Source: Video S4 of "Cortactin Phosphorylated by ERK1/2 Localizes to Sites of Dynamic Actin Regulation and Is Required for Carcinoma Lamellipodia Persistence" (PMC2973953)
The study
The authors examine cortactin, an actin-binding protein, and its phosphorylation at serines 405 and 418 by ERK1/2. They use phospho-specific antibodies, kinase inhibitors and mutant constructs to ask what these sites do in tumour cell movement, adhesion and lamellipodia.

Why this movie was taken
It is one of four live-imaging conditions (control, cortactin knockdown, knockdown plus wild-type cortactin, knockdown plus mutant). Here, MTLn3 rat mammary adenocarcinoma cells were given siRNA against rodent cortactin, then 48 h later mCherry-beta-actin (red) and GFP-cortactin S405/418A (green), in which both serines are changed to alanine. Cells on fibronectin-coated glass were serum-starved for 3 h and imaged immediately after adding 100 ng/ml EGF, by swept-field fluorescence microscopy. Single panel; only green is evident in the first and last frames. The methods state one image every 5 s for 15 min (181 frames), but this file has 91 frames, so its frame interval is uncertain. No clock or scale bar is visible.

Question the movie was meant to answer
How does the cell edge behave over time after EGF when cortactin cannot be phosphorylated at these two serines?

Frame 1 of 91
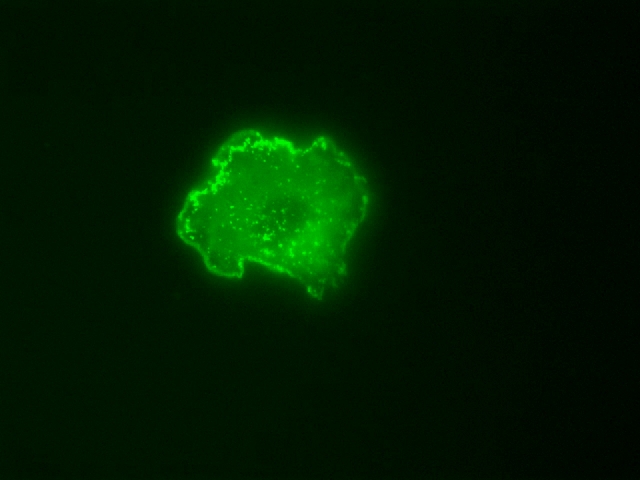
This is a single MTLn3 mammary carcinoma cell, in which EGF normally triggers broad lamellipodia within minutes. From other work, EGF receptor signalling activates the Arp2/3 complex, which nucleates branched actin that pushes the membrane outward. Cortactin binds both Arp2/3 and actin filaments and stabilises the branches, while its SH3 domain recruits partners such as N-WASP. ERK, also activated by EGF, phosphorylates serines 405 and 418 near that domain, a change thought to favour SH3 binding. Here siRNA targets the cell's own cortactin and the GFP-tagged version cannot be phosphorylated at these sites, so the movie asks whether the edge can still protrude, and hold its gains, without that input.

At the start, the mutant cortactin already concentrates at the cortex, so it does not need these phosphates to reach the edge. It forms a thin rim along some margins and a dense, clustered band along others. On one side a thin, dimmer sheet extends beyond that band, probably a lamellipodium or ruffle. Interior puncta may be endocytic or other actin-rich structures, and the dim central area is probably the nucleus. The scalloped outline has several lobes and no single dominant front; one frame cannot tell which parts are advancing or retracting.

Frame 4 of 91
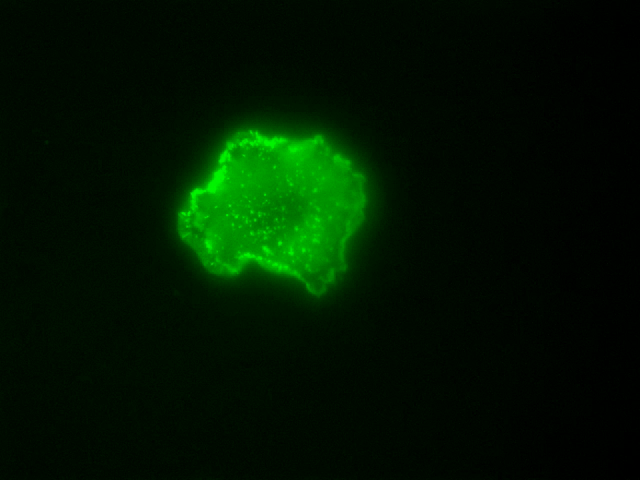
The cell is remodelling its cortical actin within its existing footprint rather than spreading, so the first response is local. The outer limits of most lobes barely move, but the concave stretch of the upper margin fills outward and gains a broad patch of mutant cortactin, consistent with new branched actin pushing a short protrusion or thickening into a ruffle. Nearby, the thin sheet beyond the clustered band narrows on one flank, where beads of cortactin merge into a thicker band; that sheet is probably folding back or retracting. The notch between the lower lobes also becomes shallower and its sharp corner rounds off.

The left lobe trades part of its continuous rim for short, broken cortactin clusters, suggesting uneven actin turnover along the edge. Much of the change appears in one step between frames, with general softening, so a focus shift may exaggerate the wider rims. Interior puncta persist. Whether these small gains last is still open.

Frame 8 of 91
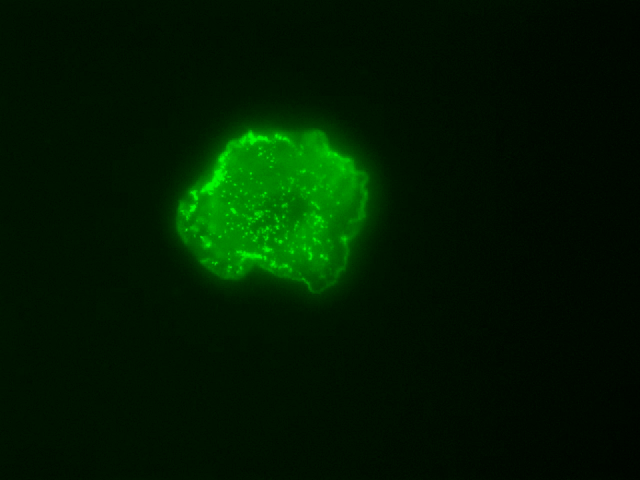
The cell now begins to push thin protrusions past its older cortactin-rich cortex, though only locally. At the upper margin, the earlier patch gives way to a small rounded lobe that keeps advancing, so that gain has lasted so far. In the notch between the lower lobes, the membrane moves outward and leaves part of the dense cortactin band inside the cell. The left lobe looks similar: its clusters break up and come to lie behind a smoother, dimmer margin. Probably new branched actin is building ahead of the older network, which disassembles or flows rearward. Mutant cortactin therefore does not prevent protrusion here.

Interior puncta become steadily more numerous and distinct, especially around and below the probable nucleus. EGF-stimulated endocytosis could recruit cortactin this way, as could invadopodium precursors, known in EGF-treated MTLn3 cells; focus moving toward the ventral surface would also sharpen them. Most of the outer footprint still barely expands.

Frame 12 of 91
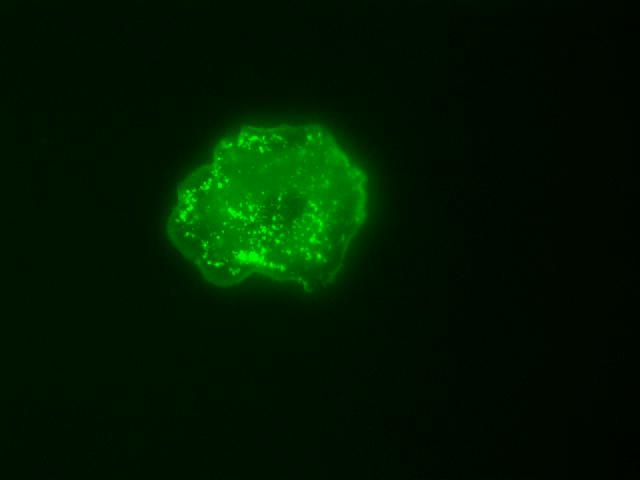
The cell shifts from patchy local pushing to broader protrusion, strongest on the left flank, and its footprint goes from about 4% to about 11% above the starting size. A thin, dim sheet advances past the old cortactin band there and joins the growing left lobe, while the adjoining lower lobe also moves outward. The new sheet has a weak, smooth rim of mutant cortactin, as expected for a young lamellipodium with branched actin just behind the membrane. The earlier small lobe at the upper margin persists and merges into a wider front, so these gains are holding so far.

The old band on the left breaks into separate clusters that stay roughly where they were. That favours disassembly in place as the edge moves on, rather than rapid rearward flow. At the lower notch the opposite happens: the band left behind by the advancing membrane stays put and condenses into a dense interior cluster. That cluster is therefore probably retained cortical actin, now on the ventral surface, rather than gathered vesicles, although smaller puncta crowd around it and the probable nucleus and sharper focus exaggerates its brightness.

Protrusion is uneven: the lower right lobe narrows and its rim becomes discontinuous, probably retracting or folding, while the right margin stays ruffled with little advance.

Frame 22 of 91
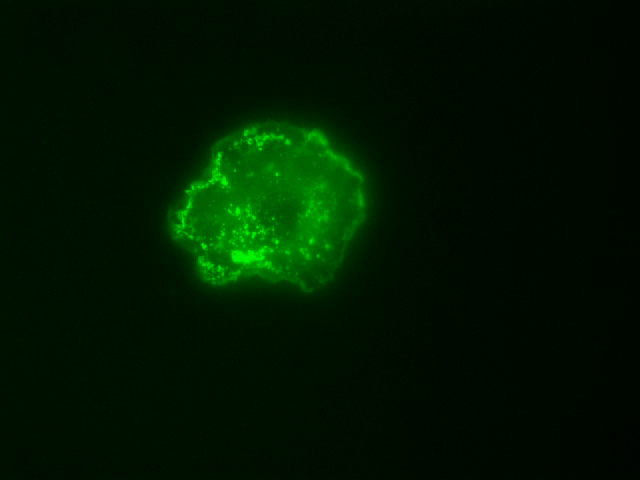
The cell first finishes its early spreading, then loses much of its left-side gain, so the mutant edge can protrude but does not hold every advance. For the first few frames the left, upper and right margins all push out thin sheets, and the footprint peaks about 15% above its starting size near frame 15. The lower part of the left sheet then draws in, leaving a point, and by frame 22 the rest has collapsed back towards the cortactin clusters behind it. The lower left lobe also loses most of its smooth margin, and puncta now reach its edge. Probably branched actin turned over faster than it was rebuilt, or the sheet lacked firm adhesion to fibronectin and folded back. Wild-type cells also retract at times, so this alone cannot be blamed on the missing phosphates.

The clusters on the left persist and join into a beaded band near their original position, which weakens my earlier suggestion that they were disassembling in place. They may mark stable actin or adhesion sites where retraction stops.

The upper margin differs: its thin sheet rounds out and still lies beyond its clusters, so the footprint remains about 10% above the start. The right margin's brief advance ends, and its upper rim condenses into a thicker cortactin band, consistent with ruffling.

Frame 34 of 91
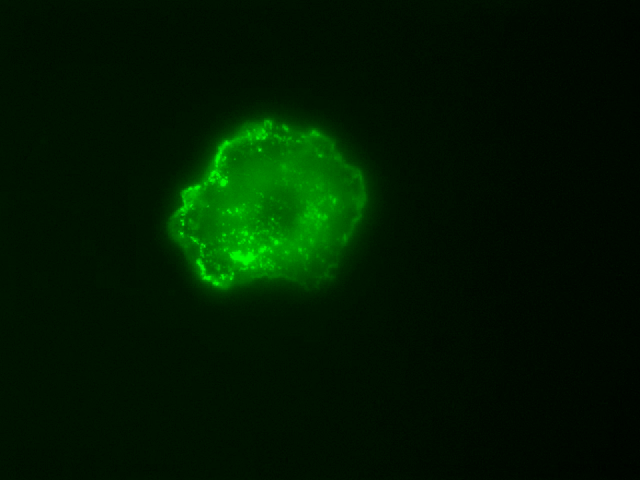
The cell edge now cycles between protrusion and retraction, with different sectors out of phase and little net spreading. The upper sheet, the gain that had lasted longest, keeps expanding for about half of this interval, then narrows to a small point and collapses, leaving cortactin clusters at the margin. The left flank does the opposite: it first pulls back into a notched, spiky edge lined with condensed cortactin, then refills the notch and pushes a thin, dim sheet past the same beads. Branched actin can therefore be rebuilt where it was lost, so the mutant cell's limitation, if there is one, lies in persistence rather than in starting protrusions. Weak adhesion of new sheets or rapid branch turnover could explain this.

Between the lower lobes, the margin settles into a smooth concave arc, probably under tension between attached lobes. The right rim loses its thick band and becomes scalloped, consistent with continued ruffling. The dense interior cluster stays in place, as expected for a relatively stable structure.

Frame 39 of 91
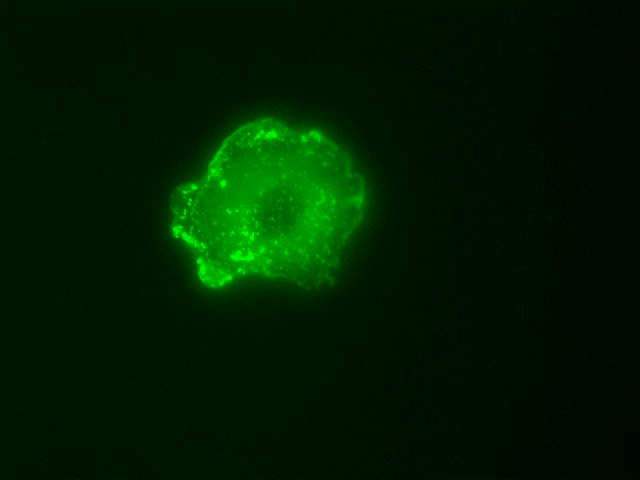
The cell restarts protrusion at the upper margin, where its sheet had just collapsed, so the out-of-phase cycling continues. Cortactin first thickens into a band along that edge; then a thin, smooth-rimmed sheet pushes past it and rounds out the upper left contour. Probably new Arp2/3-branched actin is assembling ahead of the older clusters.

On the left flank, protrusion appears to shift sideways. The sheet spreads toward the upper end of the flank, then its lower part pulls back onto condensed cortactin while a small rounded lobe remains above. Lateral spread of actin assembly, with contraction or poor adhesion behind it, could explain this. The lower left lobe swells from a narrow band into a rounded, cortactin-rich bulge, perhaps a ruffle, and the right margin gains a small fold.

The dense interior cluster holds its position but thins to a short bar, so it is less stable than I suggested, unless focus has shifted. Repeated regrowth again argues that mutant cortactin permits initiation; net spreading remains small.

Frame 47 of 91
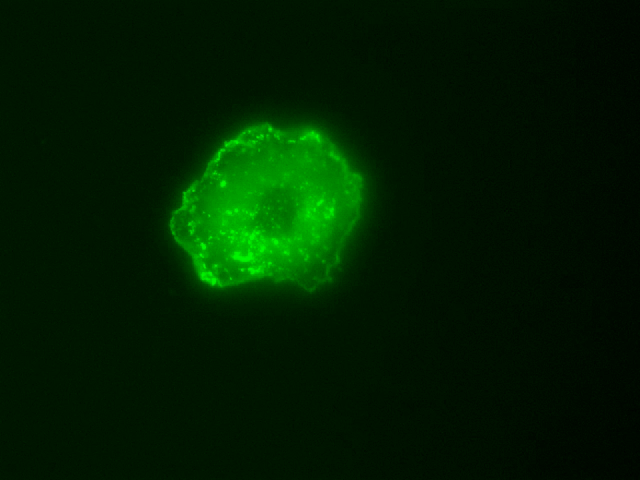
The cell evens out its outline by retracting its lobes and filling the gaps between them, so actin assembly moves around the edge with little net spreading. First, the left lobe collapses onto a dense mutant cortactin band, the lower left bulge shrinks to beads, and the upper sheet draws back toward its clusters. The bulge's brief life fits a ruffle. The cell then fills the notch between the upper and left lobes, and finally pushes a thin, smooth-rimmed lobe from the lower left flank, where the edge had just condensed.

Protrusion on this flank thus moves back downward, so the earlier upward shift was not a lasting direction. Probably Arp2/3 activity restarts wherever the old network has turned over, while new sheets remain poorly anchored.

The upper left rim changes from smooth to beaded, consistent with a stalled lamellipodium. The right margin briefly smooths into a continuous thin rim, then becomes scalloped again. The interior bar stays in place, supporting a fairly durable structure.

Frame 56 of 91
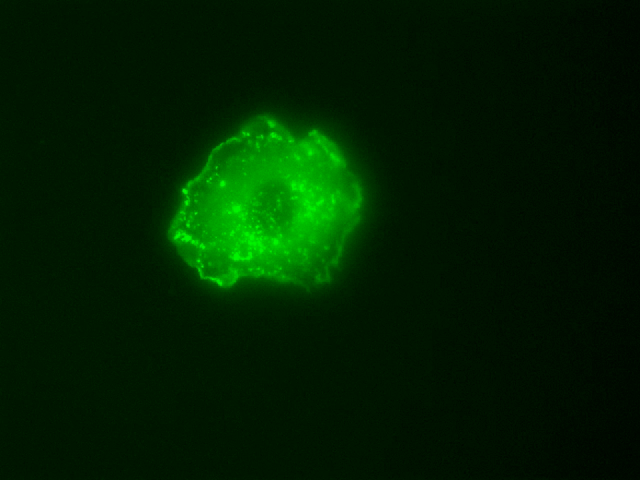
The cell pushes out its left and upper fronts together, then loses the left one, so the edge keeps cycling. A broad, dim sheet spreads up the left flank while the same side fills the gap down to the lower left lobe, which swells to its furthest extent about a third of the way through. That lower lobe gives the gain back first, onto a dense mutant cortactin band. The left sheet lasts longer, then collapses late in the interval into a pointed corner where cortactin condenses into a short, dense streak. Its branched actin was probably compacted as the sheet folded back or retracted; cortactin newly recruited to a ruffle would look similar. Just below this corner, a thin sheet already extends past the beads.

The upper margin rises while the left side is still growing, dips, and then pushes a rounded peak beyond its clusters as the left lobe fails. The beaded upper left rim becomes smooth and advances slightly, so its stall was only temporary. Competition for a limited pool of actin or Arp2/3 could explain that last exchange, but the earlier joint advance fits independent local cycles better.

The upper right band thickens, then disperses, as a ruffle would, leaving a notch beside the new peak. The cell body brightens relative to the edge, so the cell may be thickening around its nucleus or cortactin may be leaving the edge for the cytoplasm. The interior bar persists, fainter against that glow.

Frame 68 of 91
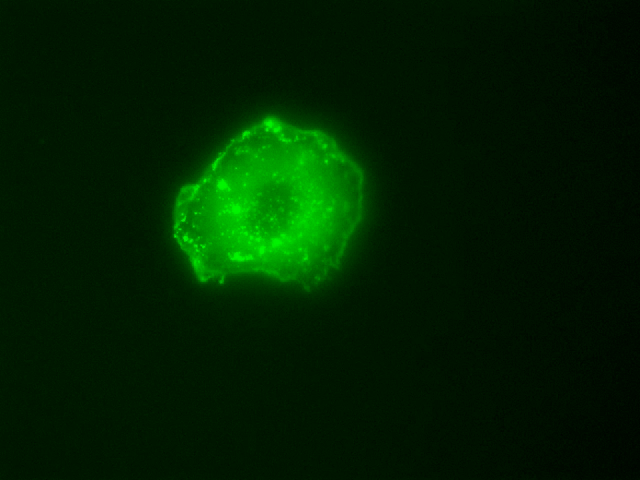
The cell keeps turning its left and upper sheets over, while its right side settles into a smoother edge. On the lower left flank, the sheet beside the pointed corner first fills out, then quickly collapses into a beaded notch. Late in the interval the cell refills that notch, and the left lobe regains a thin, smooth rim beyond its mutant cortactin clusters. The upper left front stays smooth for longer, then draws back onto a condensed band, so its recovery was also temporary. The upper peak briefly extends again before compacting into a dense cluster, probably a folded or retracted sheet.

These neighbouring fronts are both drawn back before the left lobe regrows, which again favours independent local cycles over a direct exchange between fronts.

The cell also fills the upper right notch and replaces the scalloped right rim with a continuous one, consistent with more even actin assembly but little advance. Short spikes left below the shrinking lower left lobe are probably retraction fibres, suggesting some adhesion there. The interior bar persists.

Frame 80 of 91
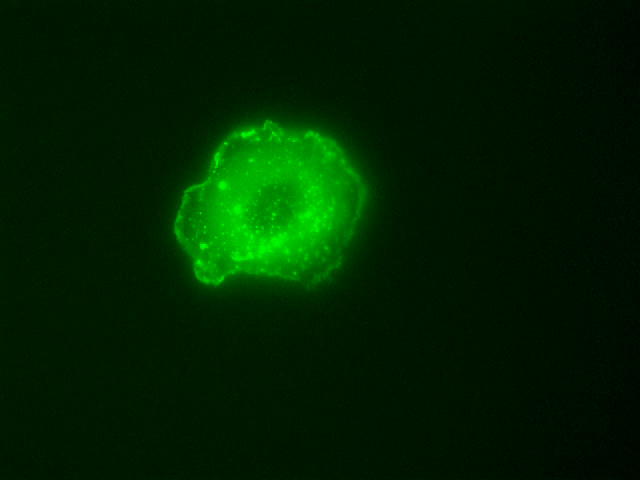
The cell completes another collapse-and-regrow cycle, and this time its left and upper left fronts advance together. The left lobe quickly retracts onto a spiky, beaded edge, then rebuilds more gradually into a broad sheet with a thin, smooth rim of mutant cortactin. The upper left margin swells into a rounded sheet over the same later period, but its top then draws back and the rim condenses again. Simultaneous regrowth argues further against one front simply taking actin or Arp2/3 from the other, though a notch between them suggests separate zones of assembly.

As the left sheet reforms, most of the beads that filled the old lobe disappear. The clusters are therefore not lasting anchors, and disassembly as new actin builds ahead looks plausible again. The dense cluster at the upper peak also shrinks to a small spike.

The lower left lobe replaces its spikes with a rounded margin, condenses into a thick band, then opens into a ring-like bulge, probably a ruffle. The interior bar dims, through turnover or focus. Net spreading remains small.

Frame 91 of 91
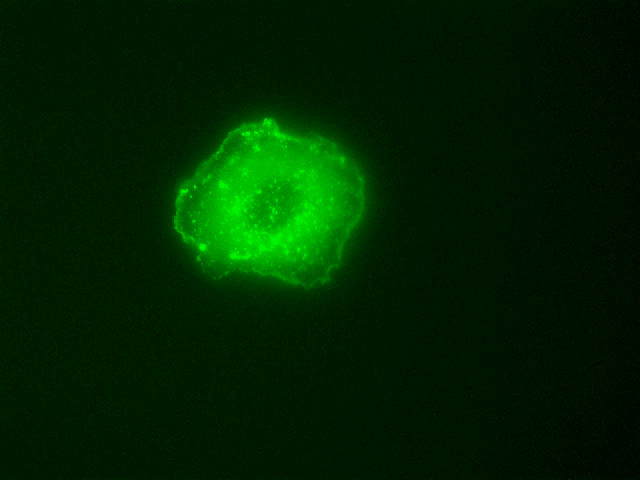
The cell ends the movie still cycling, now joining its left and upper left fronts into one margin. The left lobe narrows slightly and re-expands; then the notch between the fronts fills quickly, leaving a nearly straight edge with a thin rim beyond older cortactin beads. The boundary I took to separate two assembly zones is therefore temporary; actin assembly can spread across it, although membrane tension may help straighten the edge.

The lower left bulge flattens into a thin sheet, then collapses to scattered beads. It was thus probably a short-lived lamellipodium as much as a ruffle. The upper peak shrinks to a point, then regrows with a dense cortactin cluster that partly disperses as the adjoining sheet widens. The interior bar is distinct again, so its dimming was not permanent loss. The cell body now outshines the edge more than at any earlier step, as thickening around the nucleus or cortactin loss from the edge would produce.

Over the whole movie, this mutant-expressing cell starts protrusions repeatedly but keeps few of them: its footprint peaked about 15% above the start, then shrank slowly to about 5% above it. Short-lived protrusions are not by themselves a defect, so whether missing phosphorylation matters requires the knockdown and wild-type rescue cells for comparison.

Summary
EGF normally activates Arp2/3, which builds branched actin that pushes the membrane outward; cortactin stabilises those branches. Here a carcinoma cell, treated to deplete its own cortactin, carries a version that cannot be phosphorylated at S405/418. Only the cortactin signal is present, so actin itself is inferred. Times assume 91 frames span 15 min (about 10 s each), which is unconfirmed.

The mutant already lines the cortex at frame 1. By frame 12 (about 2 min), the cell pushes thin, smooth-rimmed sheets past older cortactin clusters on its left and upper sides, and interior puncta become prominent. The footprint peaks about 15% above its starting size near frame 15 (2.5 min). The left sheet collapses by frame 22 (3.5 min) and the upper one by frame 34 (5.5 min). Both regrow and collapse again through frames 39–80 (6–13 min), sometimes out of phase and sometimes together. The right side advances briefly, then ruffles and smooths, while the lower right lobe retracts for good. By frame 91 (15 min) the cell is rounder, with notches filled, and only about 5% larger than at the start. From about frame 50 the cell body also brightens relative to the edge, so the cell may thicken centrally or cortactin may leave the cortex. Fast branch turnover or weak adhesion could limit persistence.

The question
The mutant edge protrudes early and repeatedly, but most advances are short-lived. Frames 8–15 show one phase of spreading; frames 22 and 34 show left and upper sheets collapsed; frames 39, 56, 68 and 80 show renewed cycles with the footprint slowly shrinking. The filled notches are the main lasting gain.

The movie answers the descriptive question clearly for this one cell, but only partly answers what the phosphates do. The companion movies help. The knockdown cell extends one broad front and ends more than half again as large, whereas the wild-type rescue cell spreads briefly and then shrinks below its starting size. On net spreading the mutant cell resembles the rescue, not the knockdown, so the mutant may still restrain sustained spreading. Unlike the rescue cell, whose edge becomes quiet later on, the mutant edge keeps moving to the end. These are single cells with different starting shapes, knockdown efficiency and expression are not shown, and the frame interval is uncertain. An effect of the missing phosphates on persistence therefore remains a hypothesis.

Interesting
First, cortactin clusters often sit behind new sheets, and collapsing sheets repeatedly stop at them. They could mark adhesions or simply compacted actin. I am fairly sure of the pattern but unsure of its meaning, since some clusters disappear as sheets reform. Imaging cortactin with paxillin by TIRF, with kymographs, would test this.

Second, both main notches leave lasting structures inside the cell. The cortical band at the lower notch is overrun by the membrane around frames 8–12, condenses into a dense cluster, and then persists as a fainter bar in the same place to frame 91. A round body beside the upper left notch likewise stays fixed from about frame 19. Their origin at the cortex favours retained ventral actin, perhaps an adhesion-linked patch or invadopodium precursor, over endosomes. Their persistence is clear, their identity is not. Tks5 or paxillin labelling, fluorescent gelatin and EGF uptake would distinguish these.

Third, the left and upper edges cycle strongly while the right side advances little, despite EGF throughout the bath. Pre-existing differences in adhesion or Rac activity could cause this. My confidence is moderate, from one cell. Edge tracking in many cells with a Rac biosensor, alongside wild-type rescue, would test it.

